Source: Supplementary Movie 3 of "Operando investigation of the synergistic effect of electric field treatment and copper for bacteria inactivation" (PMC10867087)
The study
The authors use a lab-on-a-chip device to examine, in place and at single-cell level, how electric field treatment (EFT) and copper ions, alone or combined, affect Staphylococcus epidermidis. The bacteria are immobilized on poly-L-lysine-coated glass in a channel between two gold electrodes with curved edges; the curve gives a range of field strengths along the channel, strongest at its center.

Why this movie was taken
It is the combined-treatment condition; companion movies show copper only and EFT only. Cells received EFT (50 V, 2 µs pulses, 2 ms period, 10,000 pulses, about 20 s in total) with 2 mg/L copper. Filming covers the center of one channel, starting a few minutes after the pulses were removed. Gray is differential interference contrast (DIC); red is propidium iodide, added before the experiment, which enters cells with a compromised membrane and fluoresces on binding DNA. The printed clock gives seconds for each fluorescence (PI_2) and DIC image, from 0 to about 59 s. Yellow circles were added by the authors to mark cells to watch. Scale bar 20 µm.

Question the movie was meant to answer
Does propidium iodide staining of the cells change during about one minute of filming after the pulses have ended, and if so, in which cells and how quickly?

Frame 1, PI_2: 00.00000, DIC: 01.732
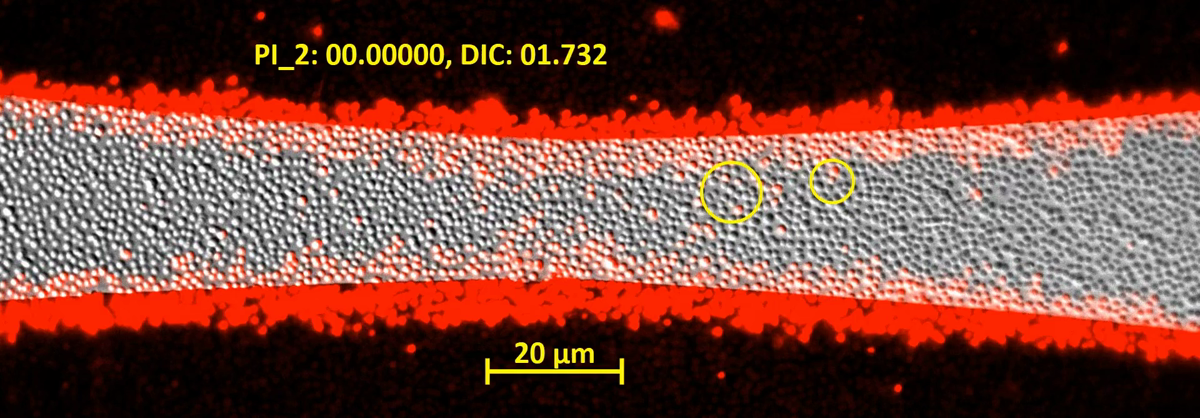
These are Staphylococcus epidermidis cocci, held by poly-L-lysine as a crowded single layer in the gap between two gold electrodes. Each cell has a thick peptidoglycan wall around one plasma membrane, which sustains the ion gradients and membrane potential that power the cell and normally excludes propidium iodide. Each pulse charges that membrane. Across this roughly 20 µm waist, 50 V gives about 25 kV/cm, enough in principle to induce around a volt across a coccus and open pores. Pores may reseal or persist, and copper could enter through them or hinder repair. The movie asks whether membranes keep failing once the field is off.

Minutes after the pulses, the population is already divided: roughly a third of the 2,000 or so cocci in the gap hold propidium. The dye has reached the DNA of nearly all cells along both electrode edges, and stained cells extend further inward, in scattered clusters, near the narrowest part where the field is strongest. Most mid-gap cells, especially toward the wider ends, still exclude the dye. The edge bias probably reflects locally higher field or electrode chemistry; this frame cannot separate them. Both circles enclose mostly unstained interior cells, along with a few that are already strongly stained and a few that are only faintly positive. Stained and unstained cocci both remain round, so permeabilization has not visibly broken the cells apart.

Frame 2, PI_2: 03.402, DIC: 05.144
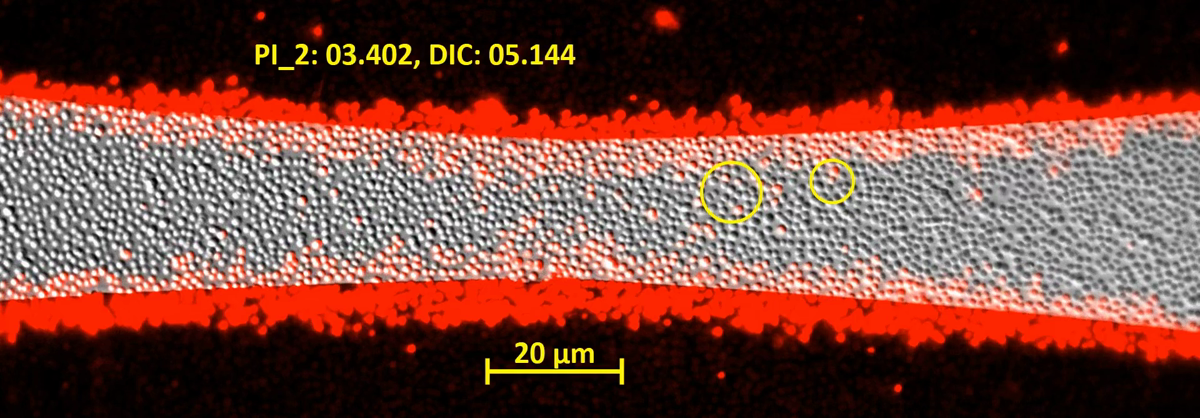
Over these 3.4 seconds almost every coccus keeps its state. The same cells are stained along the electrode edges and in the scattered clusters near the waist, their unstained neighbours still exclude the dye, and the circled cells look unchanged. The one hint of movement is a partly stained cell in the interior beyond the smaller circle, toward a wider end, which looks slightly brighter; one reading is too little to call that uptake. The cells also keep their places and round outlines, so there is no sign of lysis or detachment.

This argues against a fast, synchronous wave of membrane failure at this stage. Most pulse-induced pores in the unstained cells have probably resealed, or never grew large enough to pass propidium, while the stained cells may already hold much of the dye their DNA will bind. Slower entry remains possible: a few small pores, or damage building up from copper, could admit dye too gradually to show in one interval. The band of cells on the electrode edges is saturated, so further uptake there would be hidden; the faint and unstained interior cells are the informative ones.

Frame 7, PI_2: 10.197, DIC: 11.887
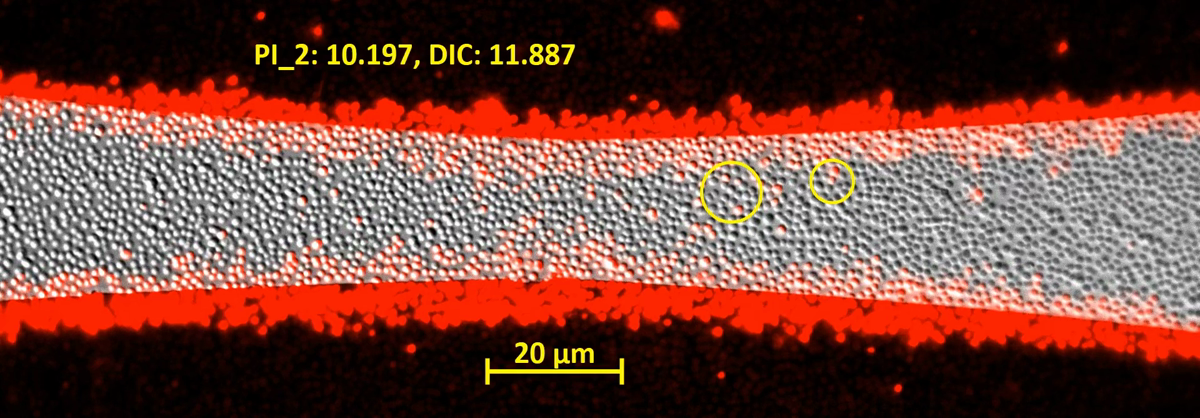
A few already leaky cocci take up more propidium over these roughly seven seconds, while none crosses from excluding the dye to admitting it. The partly stained cell in the interior beyond the smaller circle keeps brightening, to nearly twice its starting signal by 10 seconds, and the faint cell in the smaller circle, next to a strongly stained one, takes a first step up. Their membranes are evidently still open, or open again, minutes after the field ended. Elsewhere the division between leaky and intact cells holds: single stained cells near the waist remain surrounded by neighbours that exclude the dye.

Cocci sitting side by side feel a similar average field, so their different fates probably reflect differences in size, division stage, local crowding or the capacity to reseal. Propidium is small enough to fill a micrometre-wide cell quickly through large, lasting pores, so a gain spread over several seconds points to small or few pores. Unstained does not mean unharmed: copper ions are much smaller than propidium and could pass through defects that exclude the dye, but these frames cannot show that.

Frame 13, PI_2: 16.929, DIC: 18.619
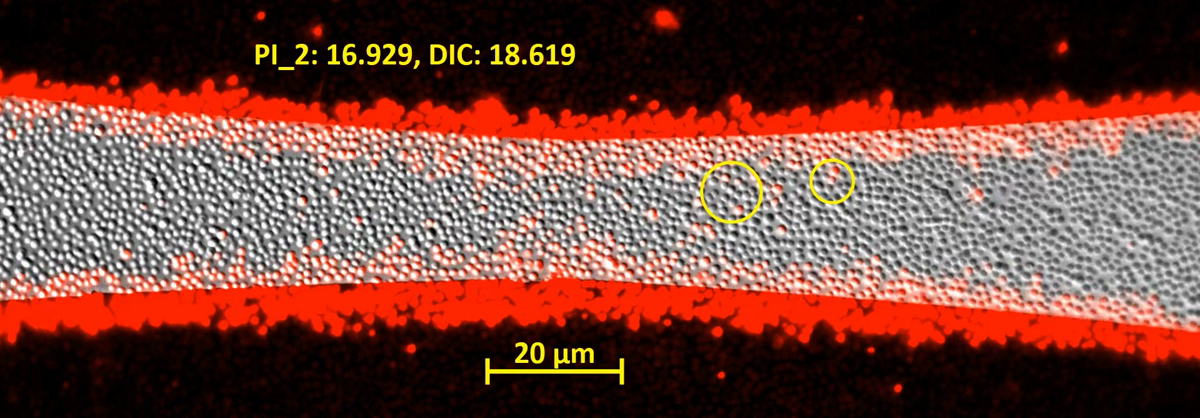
Nearly all membranes keep their state over these roughly seven seconds, with one possible exception. At the inner border of the stained band, toward a wider end of the gap, a spot that showed no propidium at 10 seconds is clearly stained by 17. Its DIC outline changes in the same readings, as an out-of-focus cell there seems to shift. Either a coccus became permeable within a few seconds, or a loosely held cell moved and exposed one already stained. The circled cells hold steady, including the faint one that had just gained dye.

With more than a thousand unstained cells in view, abrupt failure is therefore rare at this stage. The strongly stained cells neither brighten clearly nor fade, so their DNA is apparently staying inside the wall, and any dye entry into them is near its plateau or too slow to see.

If copper is adding injury, it is reaching few membranes on this timescale. At 2 mg/L (about 30 µM), copper in other bacteria attacks protein thiols and iron-sulfur clusters, and such damage could impair metabolism and membrane repair well before the membrane admits propidium. These frames neither show nor exclude that.

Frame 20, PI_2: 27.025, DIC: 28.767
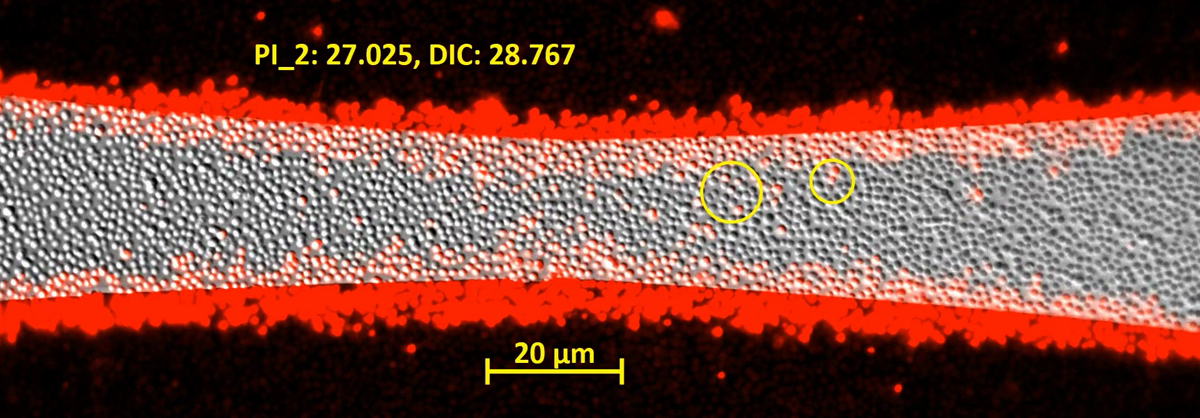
An intact-looking membrane fails in view during these ten seconds. At the inner border of the stained band on the flank of the waist, a coccus wedged between stained neighbours excluded propidium at 17 seconds, is partly stained at 20, and has reached close to its full signal by 27. It stays in place and keeps its DIC relief, so the dye has come to the cell rather than a stained cell to the spot. Uptake that nearly saturates within about seven seconds suggests pores that opened late or suddenly widened, minutes after the last pulse.

A slower case begins in the larger circle: a cell near its centre, just inward of two stained ones, goes from no dye to a first faint trace. The faint cell in the smaller circle gains another step. So some membranes give way within seconds and others leak over tens of seconds. Copper entering through old defects, pores that never fully closed, or failing repair could each do this, and propidium cannot tell them apart.

The other thousand or more unstained cells hold. Stained cocci keep their DIC relief, so they are not visibly emptying or collapsing. That fits pores wide enough for a small dye but too small, or too few, for rapid loss of ribosomes and large proteins, while the peptidoglycan wall keeps the cell round.

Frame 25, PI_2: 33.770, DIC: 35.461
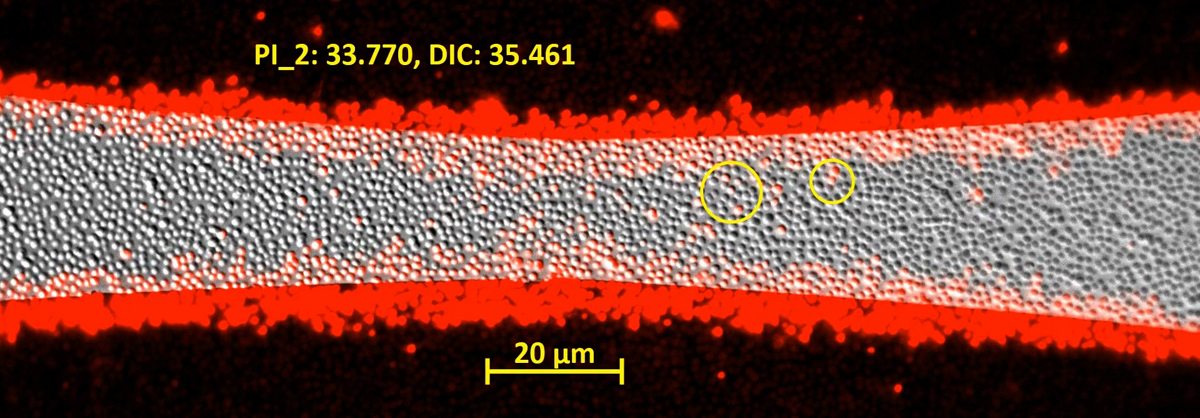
The coccus near the centre of the larger circle goes on filling with propidium over these seven seconds and now looks plainly stained, at about half again its signal at 27 seconds. It needs tens of seconds where the border cell beside the waist needed about seven, so it probably has fewer or smaller openings. The border cell itself has levelled off, as expected once its accessible DNA is loaded. A partly stained coccus near one electrode, toward a wider end, may also be gaining slightly, and a few cells at the outer rim of the stained zone on the gold are starting to brighten. Nearly all other cells keep their state.

The inner border of the stained band along each electrode does not advance as a front. That bears on its origin: small molecules such as acid or oxidants made at the gold would diffuse across half this gap in roughly a tenth of a second, so any such gradient would have dissipated soon after the pulses stopped. The band is therefore probably laid down by earlier exposure, whether to field or to electrode chemistry. Dissolved copper should likewise be fairly even across the gap by now, so continuing copper injury would be expected as scattered, cell-by-cell failures. The few late failures fit that pattern, but so do pulse-damaged membranes giving way at different times.

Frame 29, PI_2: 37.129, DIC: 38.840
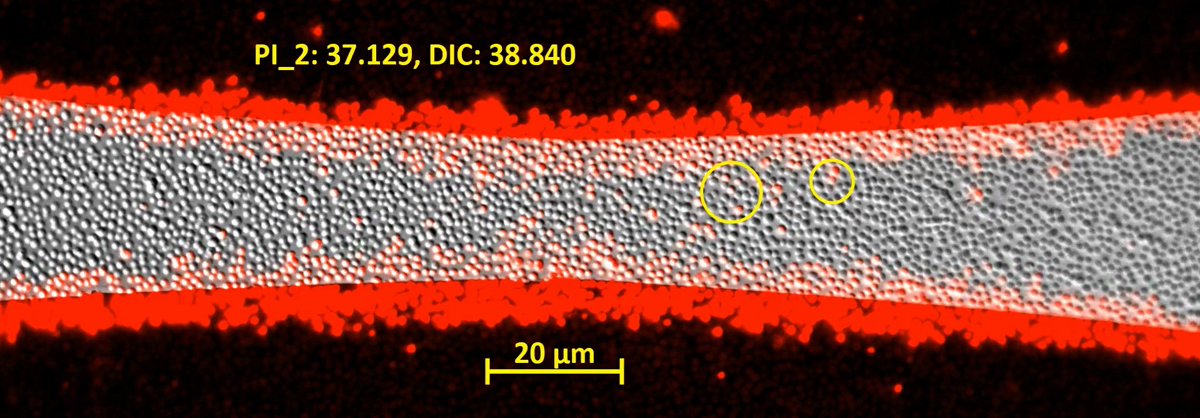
The cocci kept their membrane state through this single new propidium reading, 3.4 seconds after the last. In the clusters near the waist, the isolated stained cells and the unstained cells touching them can be matched one for one. The newly stained cell in the larger circle and the brightening cell in the smaller one pause within flicker, and only a few cells at the outer rim of the stained zone on the gold creep upward.

The number of cells makes this steadiness informative. About 1,200 cocci in the gap still exclude propidium, so even a 1% chance of failure per half-minute should have produced about twelve newly stained cells by now. Only two or three have appeared: the border cell beside the waist, the cell in the larger circle, and perhaps the one on the border toward a wider end. Late failure is therefore real but confined to a few cells per thousand. The rest have either resealed well enough to be stable on this timescale, or carry injury still below what lets propidium in. Resealing would not prove survival, since copper that entered earlier could still be acting inside intact-looking cells.

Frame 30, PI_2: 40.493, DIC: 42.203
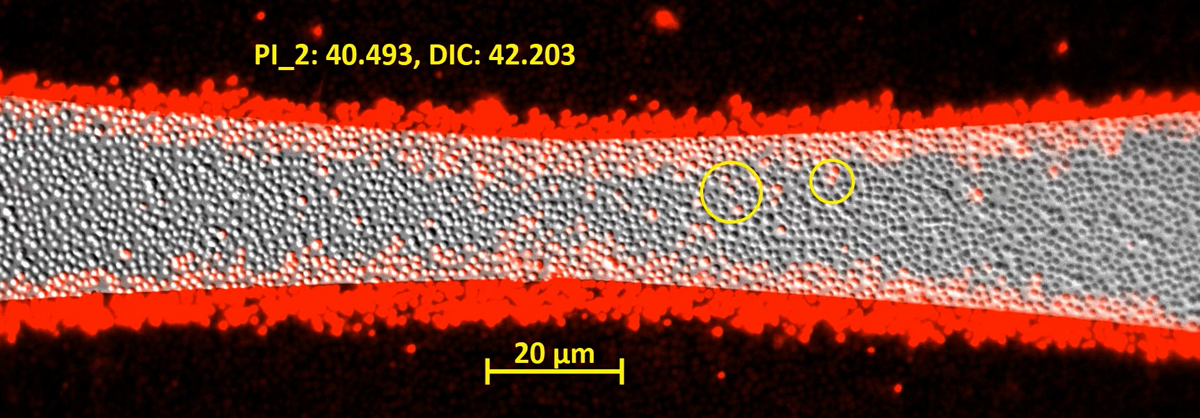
Slow leakage shows again at this reading. The newly stained coccus in the larger circle takes up more propidium, and so, by smaller fractions, do the faint cell in the smaller circle, a partly stained cell or two near one electrode toward a wider end, and several cells at the outer rim of the stained zone on the gold. Strongly stained neighbours do not change with them, so this is not a general rise in brightness; video compression may have delayed part of the step, so the gain could have begun some seconds earlier. Dye is still crossing these membranes, which have not resealed around what they first admitted.

Near the waist, a small pocket of unstained cocci sits within the stained band along one electrode and still excludes the dye, although leaky cells nearly enclose it. If dying cells were releasing something that quickly permeabilized their neighbours, such a pocket should be among the first places to fail. Its persistence instead suggests that these cells either escaped lasting pores or resealed them, perhaps because of their size, wall state or division stage.

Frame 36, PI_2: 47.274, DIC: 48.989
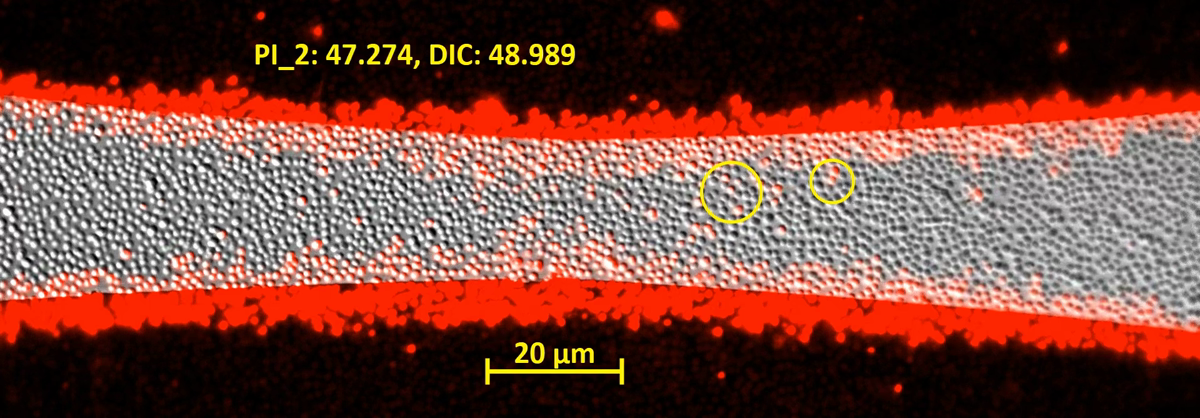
Uptake slows in the leaking cocci and no new one starts over these two readings, about seven seconds. The cell in the larger circle rises only slightly and the one in the smaller circle levels off, as expected if their accessible DNA is filling or their pores are closing. A cell at the outer rim of the stained zone on the gold is still brightening. Near the waist, where the field was strongest and unstained cells should be most likely to carry leftover defects, the single stained cells and their unstained neighbours still match one for one.

Other partly stained cells offer a further clue. A coccus with lasting open pores should keep brightening until its accessible DNA is loaded, yet several of these have stayed intermediate since filming began. Some may have been briefly permeable, admitted a little dye and then resealed around it, as some Lactobacillus plantarum cells do after pulses [PMC6934533]. They could equally look faint because of focus or less accessible DNA, and these frames cannot separate those cases. If they did reseal, copper could have entered by the same route, but propidium does not report that.

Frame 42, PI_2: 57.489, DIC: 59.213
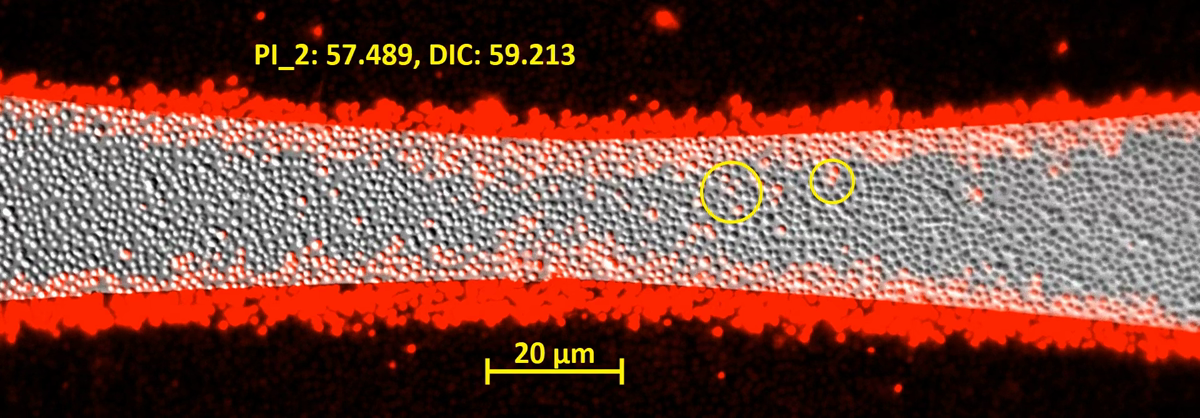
The cocci end filming with almost the same membrane states they held ten seconds ago: across three more readings none clearly starts to stain. The cell in the larger circle gains a last small amount and finishes strongly positive, a cell at the outer rim of the stained zone on the gold brightens a little further, and the cell in the smaller circle and the border cell beside the waist stay at their plateaus. Along the inner border of the stained band and in the clusters near the waist, the same leaky cells still sit against the same neighbours that exclude the dye, including an unstained pair almost enclosed by stained cells.

For the movie's question, propidium staining did change during this minute, but in few cells: one clear failure that filled in about seven seconds, one that filled over more than thirty, a possible third at the band border, and a handful of faint or partly stained cells that brightened, one within the first ten seconds and others more slowly. That is a few per thousand of the unstained population, so most of the staining was already in place when filming began. Copper's share cannot be read from this movie alone, and survival of the unstained cells needs a regrowth test.

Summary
Staphylococcus epidermidis normally excludes propidium with its plasma membrane, while the thick wall holds the coccus round. Pulses charge that membrane and can open pores, which reseal or persist. Copper could enter through the pores or hinder repair.

At 0 s, minutes after the pulses, about a third of the roughly 2,000 cocci in the gap were already permeable: most cells along both electrode edges and scattered cells near the waist. About 1,200 clearly excluded the dye. Nearly all kept their state to 57.5 s, and none visibly lysed.

A few did not. A coccus at the inner border of the stained band, beside the waist, went from unstained at 17 s to nearly full signal by 27 s. A cell in the larger circle went from unstained to strongly stained between about 20 and 57 s, and a faint cell in the smaller circle nearly doubled its signal. Another interior cell brightened in the first 10 s. A further border cell appeared stained by 17 s, though a shifting cell may explain it. Several cells at the outer rim on the gold also brightened. Some membranes were therefore still failing or leaking minutes after the field ended.

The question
Yes, staining changes, but only in a few cells per thousand. Uptake took about seven seconds in the fastest clear case and more than thirty in the slowest. Strongly stained neighbours stayed level, so brightness drift does not explain it. Saturated cells on the electrodes cannot report further uptake.

Copper's share remains open. In the copper-only companion, one circled cell also went from unstained to strongly stained over about 20 s, and a second rose faintly, so late failure does not require pulses. The companion labelled EFT-only shows the same cells as this movie and ends close to its starting pattern, so it looks like an earlier stage on this field rather than an independent control. In it the electrode edges stained first, within seconds, and cells kept staining after the 20 s of pulses.

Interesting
First, stained cells line both electrodes even toward the wider ends, where the average field is weaker, and continue a few micrometres onto the gold. Locally concentrated field or electrode chemistry could have permeabilized them. The pattern is clear, its cause uncertain. Field modelling, pH or oxidant dyes, and pulses of reversed or alternating polarity could separate these causes.

Second, touching cocci near the waist have different fates. Size, division stage or resealing capacity might set each cell's threshold; in pulsed Lactobacillus plantarum, cells that stayed intact scattered less light, as smaller cells would [PMC6934533]. I am confident of the mosaic, not of the cause. Imaging cell size and septa before pulsing, then following the same cells, would test it.

Third, the late failures differ in speed: one abrupt, one slow, while some partly stained cells never changed and may have resealed. That could mean late pore opening, a persistent small leak and repair, but the cases are few. Repeating the minute on separate fields with and without copper, counting failures per thousand unstained cells, and adding a second impermeant dye after the pulses would test copper's role and resealing.

